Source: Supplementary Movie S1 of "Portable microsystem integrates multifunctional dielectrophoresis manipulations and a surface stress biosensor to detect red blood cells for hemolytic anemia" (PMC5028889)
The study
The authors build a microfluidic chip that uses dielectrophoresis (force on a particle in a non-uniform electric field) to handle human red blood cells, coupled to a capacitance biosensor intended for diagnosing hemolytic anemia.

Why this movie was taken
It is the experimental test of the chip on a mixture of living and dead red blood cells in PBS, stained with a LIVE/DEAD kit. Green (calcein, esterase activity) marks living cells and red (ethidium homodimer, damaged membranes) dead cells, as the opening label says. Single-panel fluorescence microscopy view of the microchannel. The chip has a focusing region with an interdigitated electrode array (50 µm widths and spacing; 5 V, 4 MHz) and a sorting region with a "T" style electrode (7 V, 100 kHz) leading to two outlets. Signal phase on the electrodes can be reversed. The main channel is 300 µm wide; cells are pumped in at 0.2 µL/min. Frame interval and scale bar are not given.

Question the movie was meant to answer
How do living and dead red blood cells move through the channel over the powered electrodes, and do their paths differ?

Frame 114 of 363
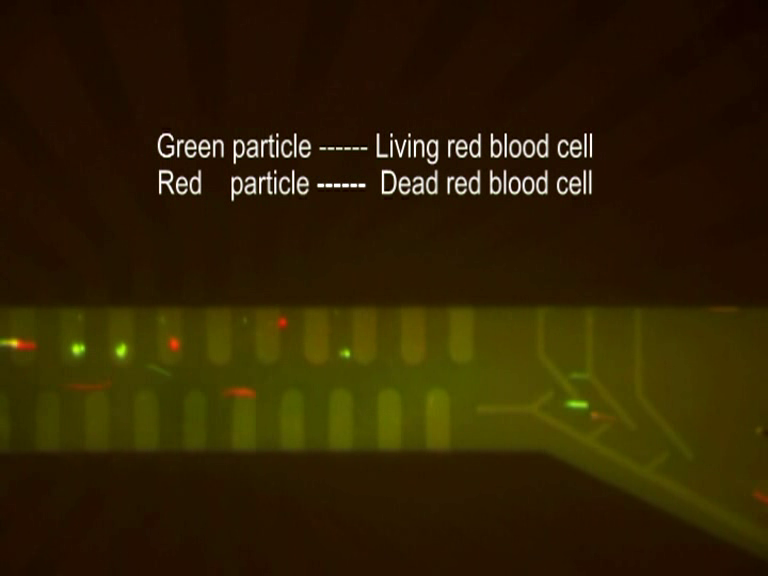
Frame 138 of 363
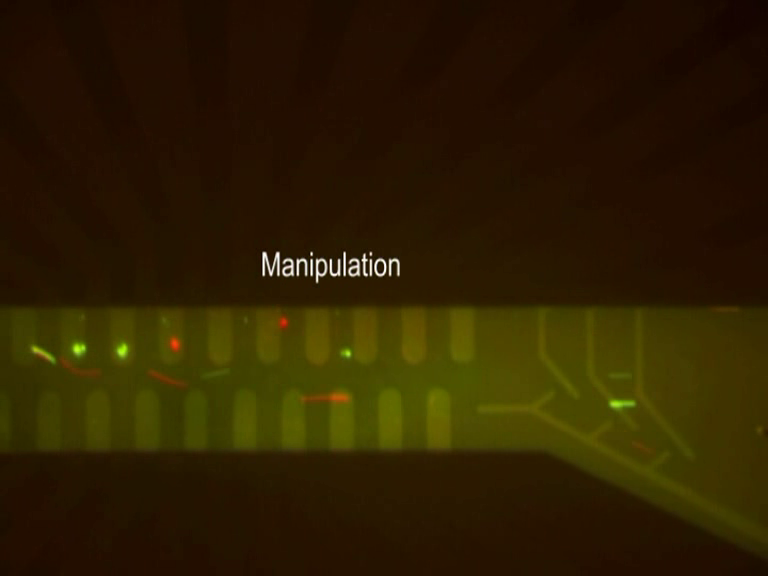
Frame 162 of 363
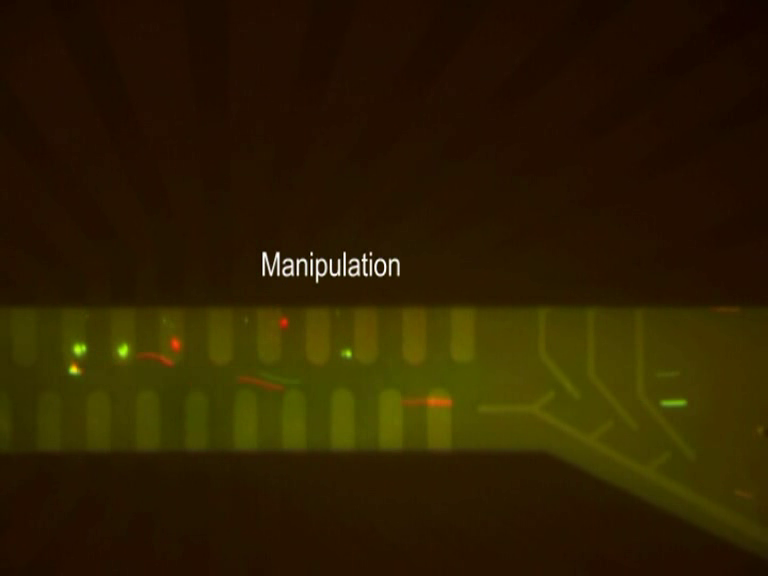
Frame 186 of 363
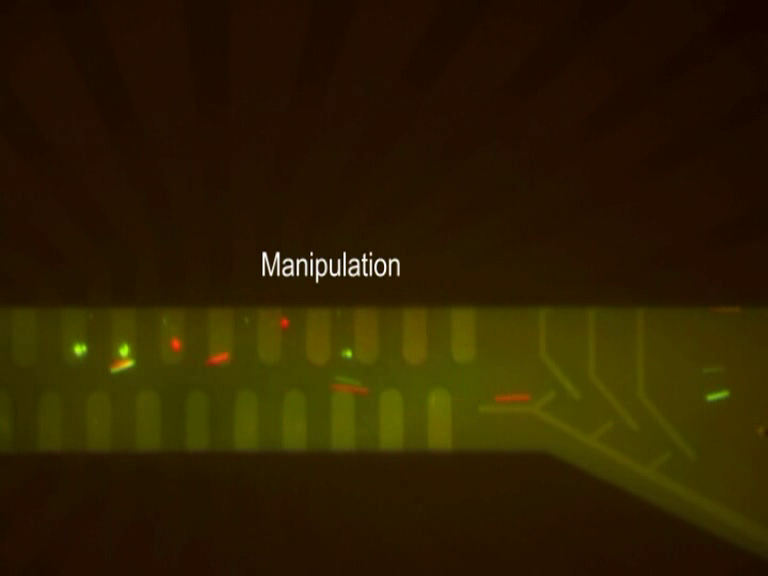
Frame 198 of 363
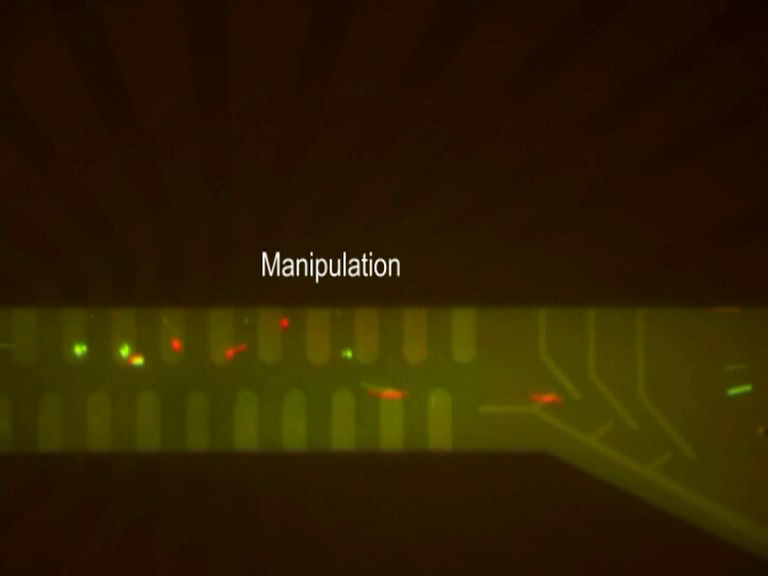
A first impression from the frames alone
Cells beside the upper electrode row crawl while cells equally far from the midline on the lower row run more than twice as fast. Seen: the upper-row dead cell, the calcein-ethidium unit and the slow living cell leave short traces near the upper tips. Dead cells and the bright living cell passing over the lower tips leave traces about two to four times longer, although they lie at about the same distance from the channel midline. Known: flow in a straight channel should be mirror-symmetric across its width. Inference: lateral position therefore cannot alone set speed, as the notes suggested. The upper-row cells are probably at a different depth, close to the electrode floor, or the two rows exert unequal forces. Living and dead cells occur in both speed classes, so viability is not the cause.

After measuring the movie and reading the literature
Blood cells often slow beside one electrode row
In this one movie, four red blood cells or cell pairs beside the upper electrodes moved more slowly than three of four cells over the lower electrodes, but the gap was usually less than twofold, one lower-side cell also slowed, and the cause, perhaps cells being pulled down to the slow fluid at the channel floor, was not tested.

The first reader saw short streaks beside the upper electrodes and long ones over the lower electrodes. The direction is there; the stated size, duration and fixed link to side are not. The decisive tests (cell height, field off, swapped leads) cannot be run on this material.

The film is 26 exposures, each repeated about 12 frames, and a cell's successive streaks join, so streak length reads as distance per exposure. I tracked eight cells. Upper-side medians were 16-24 px; lower-side medians were 76, 46, 36 and 21. Three of four lower cells beat every upper cell. In the same exposure the lower side was faster in 10 of 10 comparisons but more than twice as fast in only 2, both from one pair of tracks. Changing the lateral window leaves the direction but moves p between 0.057 and 0.23. Almost nothing ran over the lower tips after about frame 226.

Three of eight cells slowed along the array: two near the upper tips at nearly constant offset and one as it approached a lower tip. Four showed no trend and one was too brief to judge. An upper dead cell that covered 31-41 px per exposure at frames 142-178 covered 13-14 by 298-310. One outlet cell kept a steady speed, which argues against a failing pump. So side alone does not fix speed.

The reader's point that distance from the midline cannot explain the gap is sound. In this shallow channel 42 um sideways costs 0.1% of speed, whereas 4 um above the floor costs about 70%. Floor electrodes attract both cell types at the focusing frequency. Descent to the floor, or brief holding there, is therefore the likely cause of the slow cells. It is inferred. Against it, half the tracked cells never slowed, streak width did not vary with speed, and the slowest cells are slower than a 4 um height alone predicts, so they would need contact or holding.

Why slow cells gathered on the upper side is open. All five immobile bright spots lie over that row, but both rows are labelled alike, and chance or shared arrival history remains more likely than unequal rows.

The paper reports zig-zag paths and sorting, not speeds or stuck cells. That pDEP lowers and slows cells over floor electrodes is published (PMC11674913; PMC11679556). This is a small, unreplicated instance of that kind.

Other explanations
1) Few cells and their histories, rows equivalent (about 0.6; compatible with the height explanation). For: four cells a side, p 0.06-0.23; D4 fast in the upper lane early; L2 slows beside a lower tip. Against: lower exceeds upper in 10 of 10 same-exposure comparisons and all five immobile spots are on one side (not independent evidence if cells arrived in one stream or stuck together). 
2) Unequal rows: voltage, leads, or the electrode gap lying about 2-3 px off the channel midline (about 0.25). For: the immobile spots. Against: Fig. 7c labels both rows 5 V 4 MHz. Untested: lead swap. 
3) Skewed flow or tilted channel (about 0.07). Against: D4 and SL change speed 2-3 fold at one offset. Untested: neutral beads, field off. 
4) Pump slowing (about 0.03). Against: steady outlet speed of one cell. 
5) Contact with adhered cells: U advances only 8 px beside the immobile cell at x 80; possible contributor, untested. 
6) Viability (about 0.03): both stain classes are found in both speed classes, but with eight tracks a modest effect cannot be excluded.

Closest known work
PMC11674913 (opened, passages), nearest: pDEP from coplanar floor electrodes lowers a cell and reduces its velocity; nDEP does the reverse. Same: DEP-changed height sets speed. Differs: CHO cells and beads, velocity measured before and after the electrodes, no opposed lateral rows. PMC11679556 (opened, passages): same principle in a 50 um deep channel with optical array detection of beads; velocity directly related to height. PMC5028889 (source, opened): same device and movie, no speeds. PMC7281093 (abstract only): DEP immobilisation of yeast. What is left as new: only an unexplained, unreplicated excess of slow and immobile cells over one of two rows; no cause is shown. Six searches found no report of it.

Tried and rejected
Phase-correlation drift estimate locked to static areas; replaced by electrode-pattern matching. First detection script failed, rerun. Streak width as a depth proxy gave no relation with speed. Window sensitivity: direction holds in all five windows, size and p do not. Tip-edge matching within 7 px gave upper 23, 15.5, 19 (D4, U, SL) and lower 45, 37, 29 (D2, D3, L2), but L3 at one lower exposure gave 15; that measurement (frame 202) is unreliable because L3 overlaps D3. Pump slowing rejected from one outlet cell. S2 and S3 could not be opened.

